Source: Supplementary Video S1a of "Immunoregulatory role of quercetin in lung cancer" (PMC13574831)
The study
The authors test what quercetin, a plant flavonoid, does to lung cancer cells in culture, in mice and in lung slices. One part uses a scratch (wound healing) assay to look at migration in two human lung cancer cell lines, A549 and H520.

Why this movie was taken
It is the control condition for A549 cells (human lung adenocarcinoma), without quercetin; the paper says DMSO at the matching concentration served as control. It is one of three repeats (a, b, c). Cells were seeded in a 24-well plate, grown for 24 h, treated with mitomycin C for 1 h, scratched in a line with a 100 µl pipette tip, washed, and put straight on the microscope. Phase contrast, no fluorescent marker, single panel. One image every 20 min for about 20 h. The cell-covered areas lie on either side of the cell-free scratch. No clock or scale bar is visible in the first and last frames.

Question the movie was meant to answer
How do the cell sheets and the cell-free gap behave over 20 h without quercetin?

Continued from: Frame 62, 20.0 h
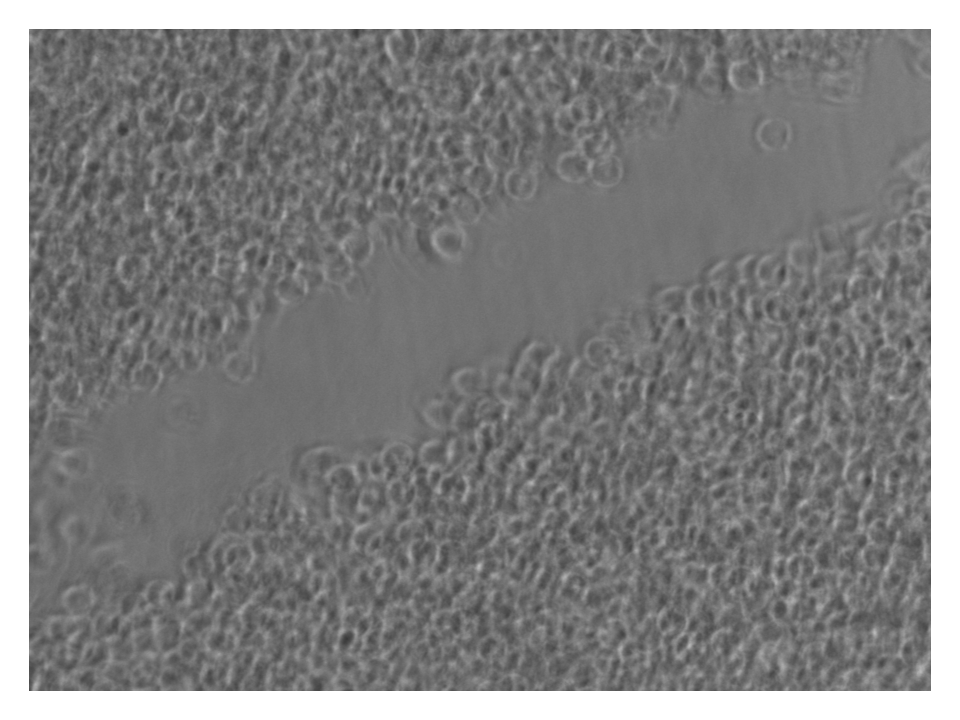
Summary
A549 cells grow as cohesive sheets. In epithelia generally, a scratch gives border cells a free edge that promotes adhesion, protrusion and traction, while followers move with them. Mitomycin C should make migration and spreading, rather than division, the main drivers. Here the first rows began to move within the first hour and closed the gap as continuous fronts without long leader-cell fingers. The gap had narrowed by about a sixth at 2.6 h, a quarter at 4.3 h and two fifths at 8.2 h. Early motion was graded: the front moved about three times as fast as cells roughly two rows back, and deeper cells hardly moved, so the border probably spread or decompressed away from a nearly still interior. Between about 7 and 9 h both fronts slowed about fivefold, and from then on they only crept. Late on, the outer rows moved together very slowly, while deep outlines kept changing without net flow, more slowly than at first. Some edge cells changed shape reversibly. Loss of traction, wound signalling or crowding pressure could explain the slowdown, and mitomycin C toxicity could contribute; phase contrast cannot separate these causes.

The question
Without quercetin, the two sheets move toward each other and close about half of the gap in 20 h, leaving it open by about five cell diameters. Roughly four fifths of that closure happens in the first 8 h; the 15.4 and 20.0 h frames show the near-standstill. Both sheets contribute almost equally, with the ragged one ahead by only about a tenth to a fifth overall. The movie answers the question clearly for this field, but only partly for the control condition. The two sister control movies close less by 20 h, by about two fifths and just over a quarter, yet they keep closing without a sharp break, and their border cells look more elongated and spread. The fast start and stall seen here are therefore not typical of all three repeats. This movie shows nothing about quercetin's effect by itself.

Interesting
First, both fronts slow abruptly at about 7 to 9 h although wide free space remains, and the sister controls do not. Mitomycin C alone is an incomplete explanation, because the same protocol is described for the repeats and because another epithelial line (MDCK) migrates for a day or more after a 1 h mitomycin C pulse [PMC5990758]. Higher starting density, later loss of crowding pressure or a change in culture conditions are guesses. I am fairly sure of the pattern, but not the cause. Matching starting density, with traction force microscopy and an ERK activity reporter, could test it.

Second, the flow changes from a fast edge pulling away from its followers to a slow creep shared by several rows. This could mean that early closure used spreading or release of compression in the outer rows, which then ran out. Confidence is moderate, because cells overlap in these images. Nuclear labels to track density and cell area by row could test it.

Third, the ragged margin's loose cell elongates ahead of the sheet by 6.2 h, is recontacted, rounds sharply by 18.4 h and briefly becomes pointed again by 19.0 h. Similar reversible rounding occurs in the smoother margin's creeping pair. This could mean unstable adhesion or cycles of contraction; death of the loose cell is possible. Confidence is moderate. A live actin marker, a paxillin reporter and a viability dye could distinguish these.

